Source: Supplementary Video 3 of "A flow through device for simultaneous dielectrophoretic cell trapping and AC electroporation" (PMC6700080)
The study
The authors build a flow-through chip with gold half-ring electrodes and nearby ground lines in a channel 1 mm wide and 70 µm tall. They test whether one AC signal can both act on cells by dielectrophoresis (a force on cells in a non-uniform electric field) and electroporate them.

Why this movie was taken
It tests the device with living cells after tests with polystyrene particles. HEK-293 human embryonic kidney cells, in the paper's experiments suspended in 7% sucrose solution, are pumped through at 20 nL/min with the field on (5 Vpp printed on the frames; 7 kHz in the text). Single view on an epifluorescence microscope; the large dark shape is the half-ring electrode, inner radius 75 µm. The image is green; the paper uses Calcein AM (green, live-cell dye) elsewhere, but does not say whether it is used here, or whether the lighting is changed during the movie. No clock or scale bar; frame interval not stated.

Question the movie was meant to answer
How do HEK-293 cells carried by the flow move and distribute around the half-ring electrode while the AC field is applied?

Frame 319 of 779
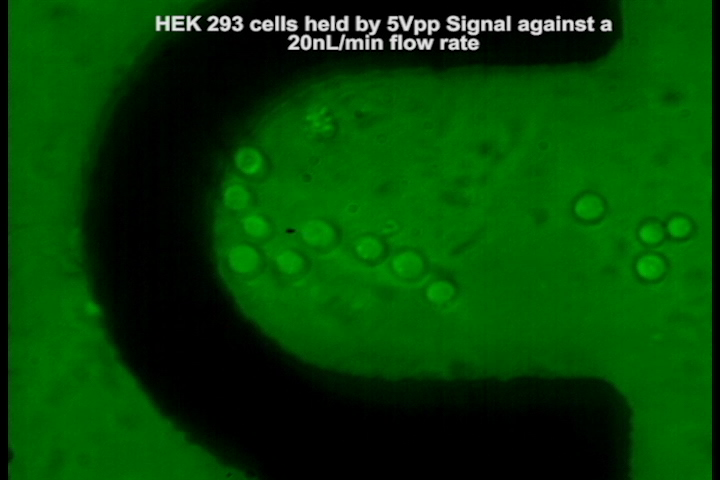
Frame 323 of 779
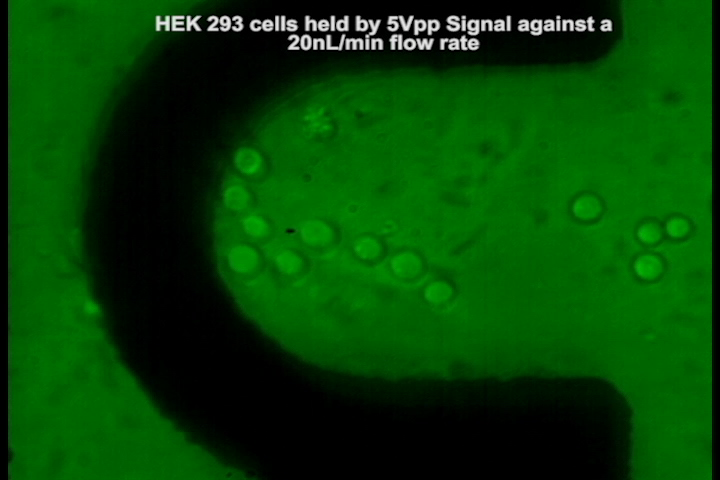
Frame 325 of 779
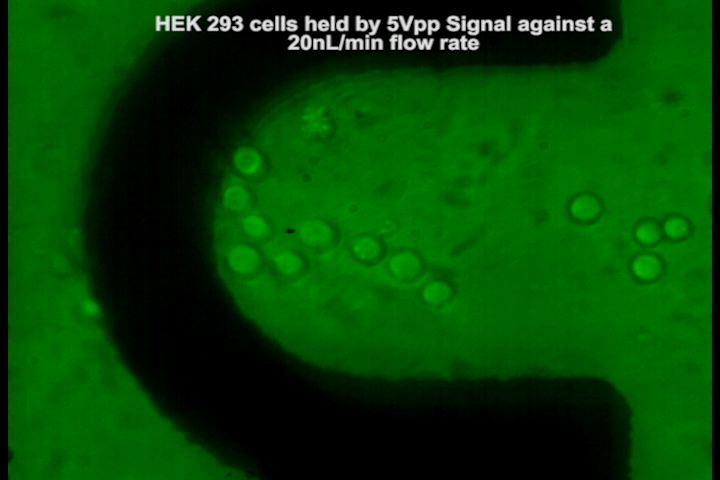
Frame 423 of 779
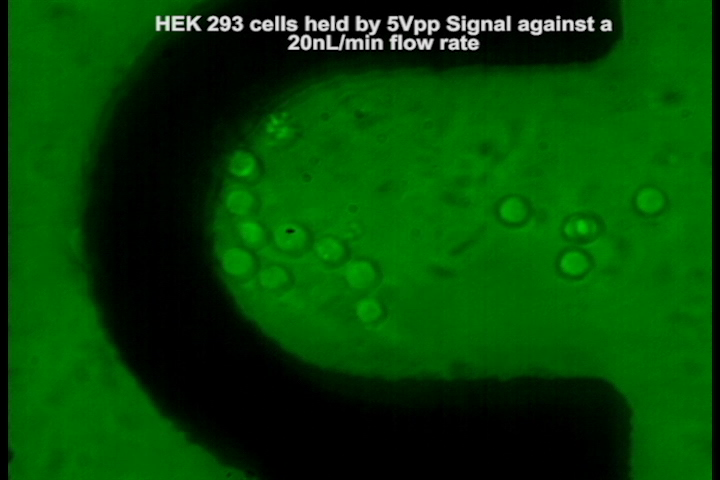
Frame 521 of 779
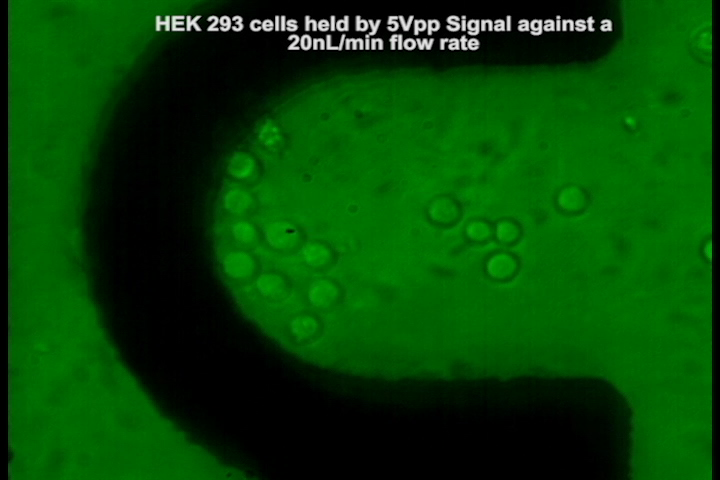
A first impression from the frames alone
The 'overtaking' pair behaves like a bound doublet that tumbles once, then locks in line with the flow. The notes read this as two cells crossing at different heights. The frames fit something more specific. Centre spacing stays near one cell diameter (roughly 13 µm) over about 289-334. It then shrinks, collapses to full overlap near 423-445, reopens with the smaller cell in front by 490-512, and stays at about the same value to the end. Relative motion is fastest at overlap and nearly zero on either side. Two independent cells in different flow layers should pass at a steadier rate and keep separating. A touching pair rolling end over end in near-wall shear would give this slow-fast-slow projected spacing and equal spacing before and after (established for doublets in shear). The smaller cell does nearly all the moving while the larger keeps close to its neighbour's pace, as if rolled over by it. The later lack of any second tumble, over a longer time than the first took, could mean that field-induced dipoles or growing repulsion stabilise the axis (inference).

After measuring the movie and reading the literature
A trailing cell climbs over its leading neighbour
In one pair of touching cells drifting along the channel, the rear cell sped up, crossed the front one and ended ahead of it at nearly the same spacing; rolling over its neighbour in near-wall flow explains this best, but neither cell height, a bond between the cells nor an effect of the electric field was tested.

What could not be tested comes first: the movie has no height data, no field-off run and only one such event (1 of 1), and none of the three other movies can show it. What follows about mechanism is inference.

What is seen: two small HEK-293 cells, one behind the other, swap order. The pair's overall length is 57.4 px before, falls to one cell width near frame 438, and returns to 57.1-57.2 px until about frame 700; centre spacing is about 5% longer afterwards. The path is nearly mirror-symmetric in time; a constant-rate pass misses by 6.5 px, smooth rotation-like curves by about 1 px. The front cell keeps its pace; the rear cell alone nearly doubles its speed, then returns to it. Ring sizes favour an exchange, though a second width measure disagrees.

The best reading is that the rear cell rode over the front one through faster fluid near the wall. Bystanders are being compressed (5 of 7 spacings shrink), which could have pushed it up. The one other passing pair, side by side, kept separating from 34 to 56 px.

Several results count against a neat tumble. The rear cell's brightness returned after the crossing, but the front cell's did not, so equal final heights are not shown. The crossing is two to three times slower than a free doublet should show if single-cell speed is taken as floor speed (inference). Fits to the crossing alone cannot tell a tumbling doublet from other smooth curves.

A bond is not shown. The spacing is steady afterwards, but so is that of the front cell to a third neighbour (36.6±0.5 against 30.6±0.7 px), a pair that did not tumble. Locking by the field is not needed. A free two-sphere doublet should stand up again near frame 668 and does not, while a later cell still moves at 0.68-0.79 px/frame, so flow had not stopped. Yet floor contact, weight and compression would also prevent it: the paper draws settling cells and a downward trapping force. A free fit puts the next turn after the movie ends.

The passages, figures and supplement read do not mention the swap; Figures 1, 4, 6 and 7 were not opened. Nearest is PMC6187656, where bead chains tumble in flow under dielectrophoresis and the trailing bead becomes the leader, driven there by the electrode field. What is left is one live-cell example of a known kind.

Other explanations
Absolute probabilities for the swap.
(a) Adhered or dipole-bound doublet tumbling, about 25%. For: symmetric path, near-equal length; the only control, 1 of 1 unrelated side-by-side passing pair (frames 1-111), did not keep its spacing (34 to 56 px), though it passed laterally, not over the top. Against: steady spacing is not specific, since 2 of 7 pairs are steady, A-B (30.6±0.7) and A-C (36.6±0.5), and A-C did not tumble. A rigid two-sphere doublet (ratio 1.98) fitted to the crossing predicts a second upright near frame 668, which is absent; over all data it misses by 2.36 px. A free ratio gives 3.25 (rms 0.76), not a two-sphere value, with the next upright near 830, after the movie (830 is inference).
(b) Unbonded contact rollover, B pushed or carried over A and resettling by weight or downward nDEP, about 45%. Explains the missing second tumble without locking. Against: settling must happen to match the pass so that no gap opens; not tested.
(c) Independent cells in separate flow layers that later meet the same level without guiding contact, about 20%. For: cells do pass each other here, and A's contrast never recovers. Against: B's slowdown to its old speed and no separation for over 200 frames.
(d) Bounce without exchange, or overlap/tracking artefact, about 10%. For: conflicting width measures. Against: smooth continuous edges through the overlap.
Separate question, why no second tumble: field locking about 8%; floor contact, weight and compression are enough. Falling flow is unlikely, as 1 later cell (F) still moves 0.68-0.79 px/frame at frames 620-740.

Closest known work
PMC6187656 (opened), nearest: 'tumbling motion of pearl chains' under DEP in flow. Same: a touching chain carried by flow turns over and the trailing particle becomes the leading one; nDEP chains are most stable along the field. Different: polystyrene beads at 20 Vpp, 20 MHz crossing electrodes, the turn driven by the changing field. What is left as new: a single example with live cells over bare floor inside a half-ring trap.
PMC4094478 (opened): cell-cell dipole interactions form chains of MDA-MB-231 cells; static distributions, no tumbling.
PMC10191443 (opened): rigid colloid trimers flip under a DC field; self-propelled, not carried by shear.
Doublet rotation in shear is established knowledge. Search hits (titles and abstracts only) showed no cell pair doing this in such a trap.

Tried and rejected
Peak (LoG) tracking through the overlap: the lens pulls the peaks; ring edges used instead. First script crashed. Four-direction radii were contaminated by neighbours. Automatic tracking of the early passing pair jumped between features; redone from hand waypoints with centroids. Half-level widths disagree with ring diameters for identity. Fits to the crossing alone (frames 385-500) cannot tell a tumbling doublet from a tanh or other smooth curve: all 1.09 px rms, against 2.84 for a line. Ring contrast as a height measure is confounded by background and overlap. D and E speeds after about frame 680 are unreliable. No frame interval is given, so no absolute period was computed.

